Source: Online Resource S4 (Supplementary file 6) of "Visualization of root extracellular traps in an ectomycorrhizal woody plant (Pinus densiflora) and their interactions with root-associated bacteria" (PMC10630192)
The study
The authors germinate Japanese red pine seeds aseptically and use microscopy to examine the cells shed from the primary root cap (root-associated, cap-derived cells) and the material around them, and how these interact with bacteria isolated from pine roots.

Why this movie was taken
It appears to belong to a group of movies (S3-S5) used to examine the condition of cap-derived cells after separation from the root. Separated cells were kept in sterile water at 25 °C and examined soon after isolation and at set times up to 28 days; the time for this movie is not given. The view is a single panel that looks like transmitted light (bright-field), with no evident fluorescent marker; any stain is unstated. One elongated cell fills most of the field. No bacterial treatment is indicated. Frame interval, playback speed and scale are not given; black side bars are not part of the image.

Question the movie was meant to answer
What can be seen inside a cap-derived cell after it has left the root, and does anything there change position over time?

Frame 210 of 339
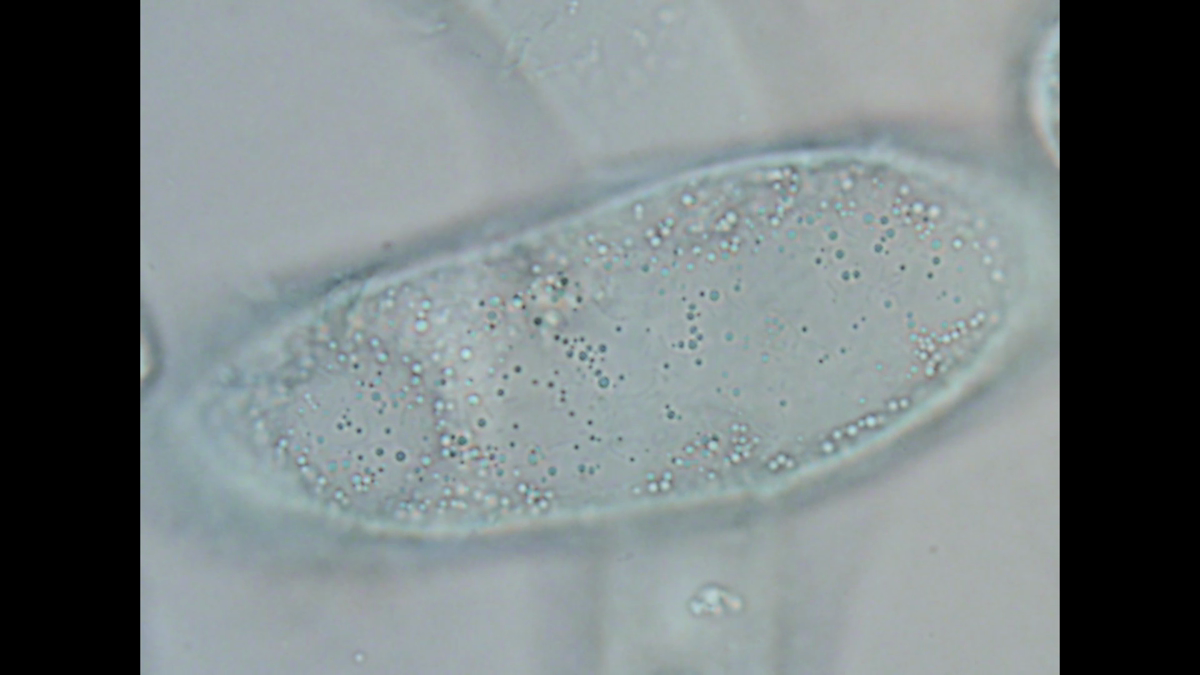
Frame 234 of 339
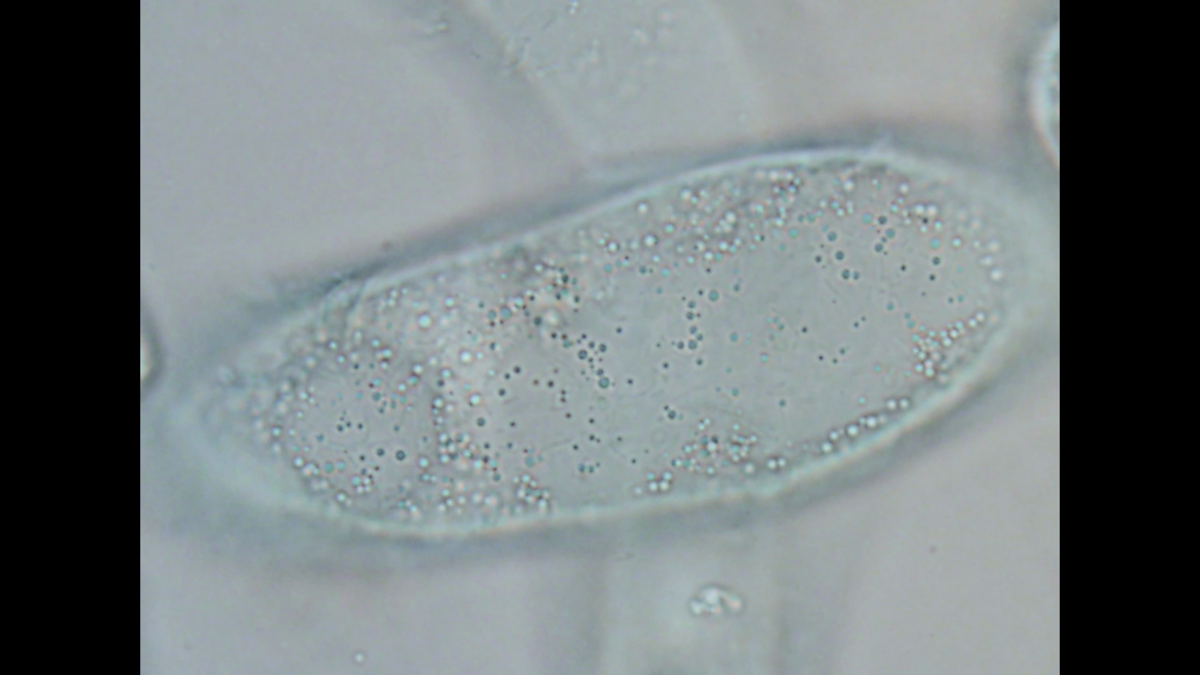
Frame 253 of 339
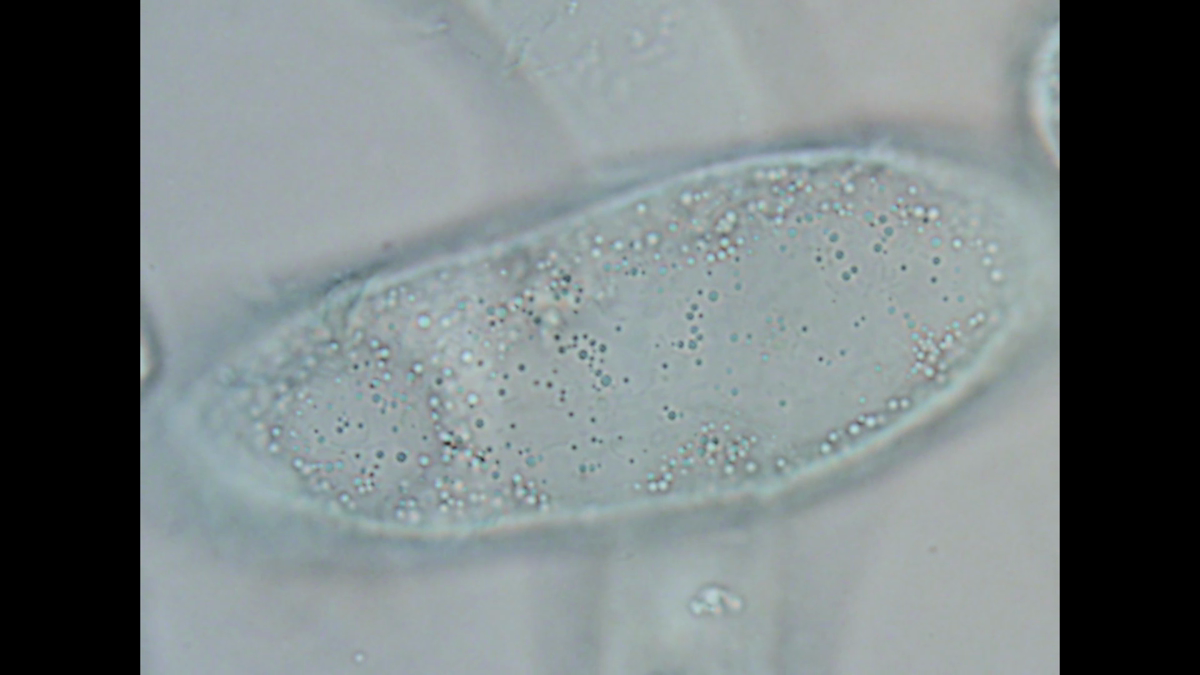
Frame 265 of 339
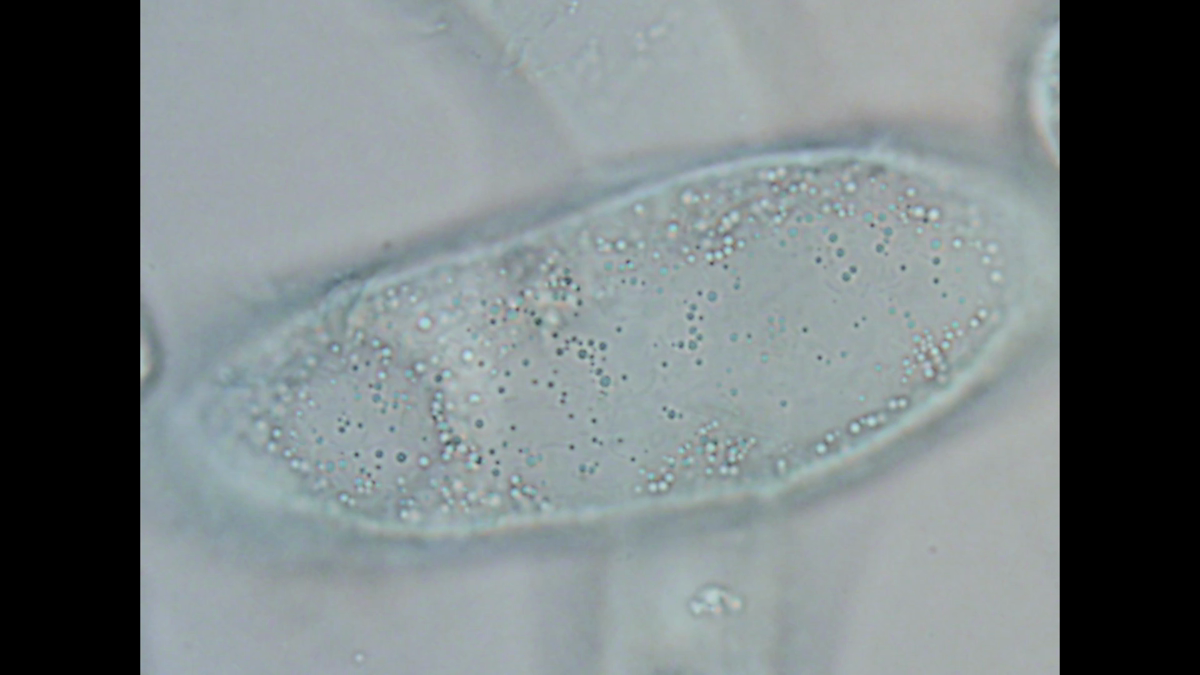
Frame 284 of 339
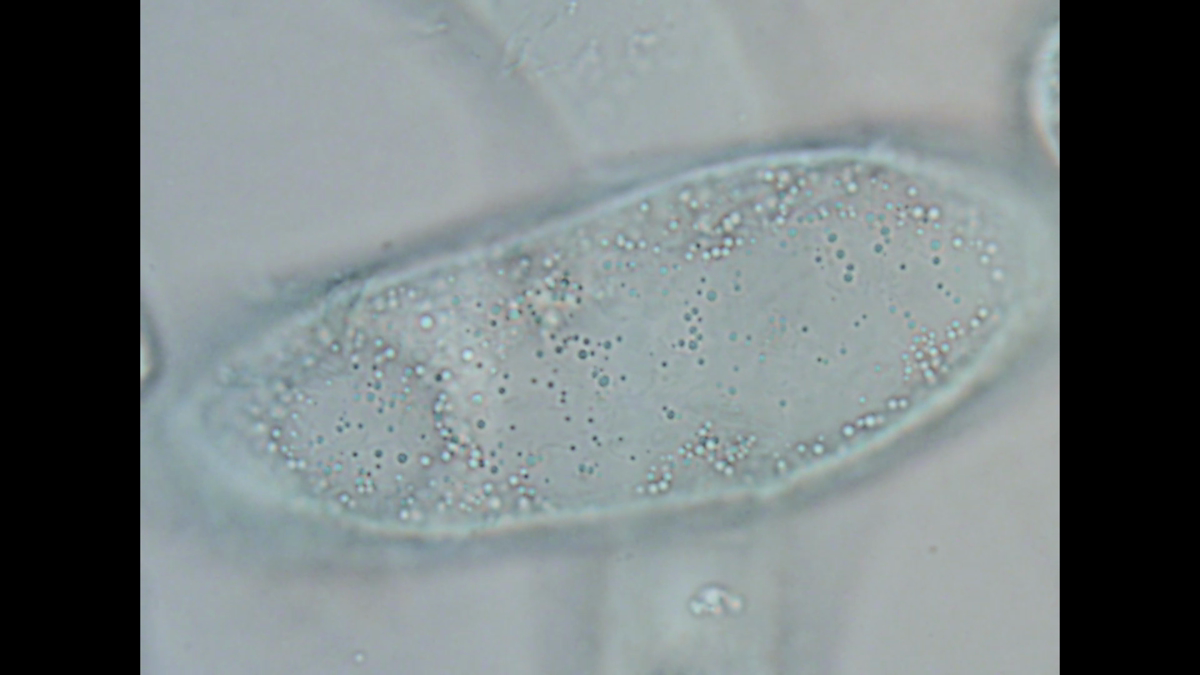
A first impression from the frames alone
The two long margins carry granules in opposite senses, like a very weak circulation. Seen: beside the upper margin, single granules travel toward the broad end (from about 210, and again around 253-284). Along the lower wall, single granules travel toward the narrow end (about 213-234, 284-302, 307-325, 325-339). They pass neighbours that stay put, and one passes behind a larger granule at another depth. Whole-cell drift or tilt would not move the two margins oppositely. Known: plant organelles move stop-and-go on actin with myosin. Inference: a detached cap cell with most granules unattached still runs a residual, polar, ATP-using circuit. Only a handful of runs support this, and they were picked by eye.

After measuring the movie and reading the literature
Week-old shed pine cell: two-way granule traffic
In one pine root-cap cell filmed a week after it left the root, granules mostly travel in opposite directions along its two long sides, which looks like ordinary plant cytoplasmic streaming, already reported for this movie by the authors.

Plant cells stir their contents by hauling organelles along actin. The finding claims that a pine root-cap cell, a week after leaving the root, still runs a weak, one-way circuit: out along one wall and back along the other.

What could not be tested comes first. There is no inhibitor, killed cell, actin marker, time scale or length scale, so motor, energy use and 'residual' are inference from general plant biology. A circuit was tested and not found: neither rounded end shows a preferred turning sense, 3 against 4 runs at the broad end and 4 against 3 at the narrow end.

The two-way traffic itself is there, in this one cell. After merging fragments of the same run, 14 of 15 runs longer than 20 pixels go in the stated sense, 9 of 10 on the upper margin and 5 of 5 on the lower wall. At 12 pixels it is 17 of 22, with neither wall significant alone; at 8 pixels 21 of 31. Kymographs show granules starting, pausing and passing still neighbours. Fixed features hardly move, and motion exceeds diffusion only along the wall. Mid-face granules look confined, not free.

Several measurements weaken it. Dark-granule detections on the upper margin have no significant bias and their few long merged runs go mostly the other way, 3 of 4. The upper margin shows no preference in the first third by one measure. The mid-face drifts slightly toward the broad end. Lower-wall runs begin well before frame 210.

Among the other cells, one of two fresh cells (S3) is clearly opposite: 32 of 43 clusters one way, 33 of 37 the other. Its neighbour has one clear side, 39 of 48, and a weak one, 29 of 54. The second day-7 cell (S5) has one strong side, 81 of 97, and no clear return, 56 of 96. Opposite margins are thus clear in 2 of 4 cells: not a rule, and not specific to old cells.

The authors caption this movie as cytoplasmic streaming after seven days and say so in the text. Figs 1, 2, 8 and S1 add no direction. The nearest opened account of the pattern is in root hairs, where opposite actin polarity on the two sides is argued. What is left as new is a direction count in one cell. A useful next test is to follow the same cells from day 0 to day 7, with scale, timing, an actin inhibitor and killed controls.

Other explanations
1. Drift, tilt or rotation of the cell: under 1%. Fixed features move under 0.45 px; neighbours of running granules stay still.

2. Brownian motion with picking by eye: about 2%. Runs are superdiffusive along the wall and not in the mid-face. Directed runs are secure; the sign bias rests on about 15-22 merged runs.

3. Tracker identity swaps: about 3%. Kymographs need no linking and agree. Crowded S3 cells are more exposed.

4. Passive flow from a shifting vacuole or heating: about 4%. Single granules pass still neighbours and pause, but the small mid-face drift means a contribution cannot be excluded.

5. Separate lanes with locally fixed direction, not one circulation: a variant of streaming, about 60% given that streaming is right, because no turn is seen at either end. A return out of the focal plane remains possible.

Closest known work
PMC10630192 (source; passages and figures opened): same movie, streaming at day 7 reported; direction and margins not described.
PMC3953408 (passages opened; nearest for the pattern): Arabidopsis root hairs; organelles move both ways by circulation or reverse-fountain streaming, and the authors argue that actin bundles on the two sides have opposite polarity. Same pattern; differs in species, in being attached growing cells, and in having labelled actin.
PMC12329210 (passages opened): review of actin-myosin XI streaming around the vacuole; general mechanism.
PMC7154840 (passages opened): review; detached cap cells stay viable for days to weeks. Same persistence, no streaming passage found.
PMC13680970 (abstract only): myosin-driven organelles may move others indirectly.
Left as new: only a direction count for one conifer cap cell at day 7.

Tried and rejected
Drift (rejected). Duplicate frames (removed before tracking). Pure diffusion (rejected). Closed circuit (searched for at both ends, not found). Opposite margins as a rule (not found: S5 right side 40 positive and 56 negative clusters, p=0.13; S3 cell 1 left side 25 and 29, p=0.68, though its mean is -0.53 px [-0.99, -0.07]). Fragment counts as independent evidence (replaced by merged runs). Speeds in real units (not possible).

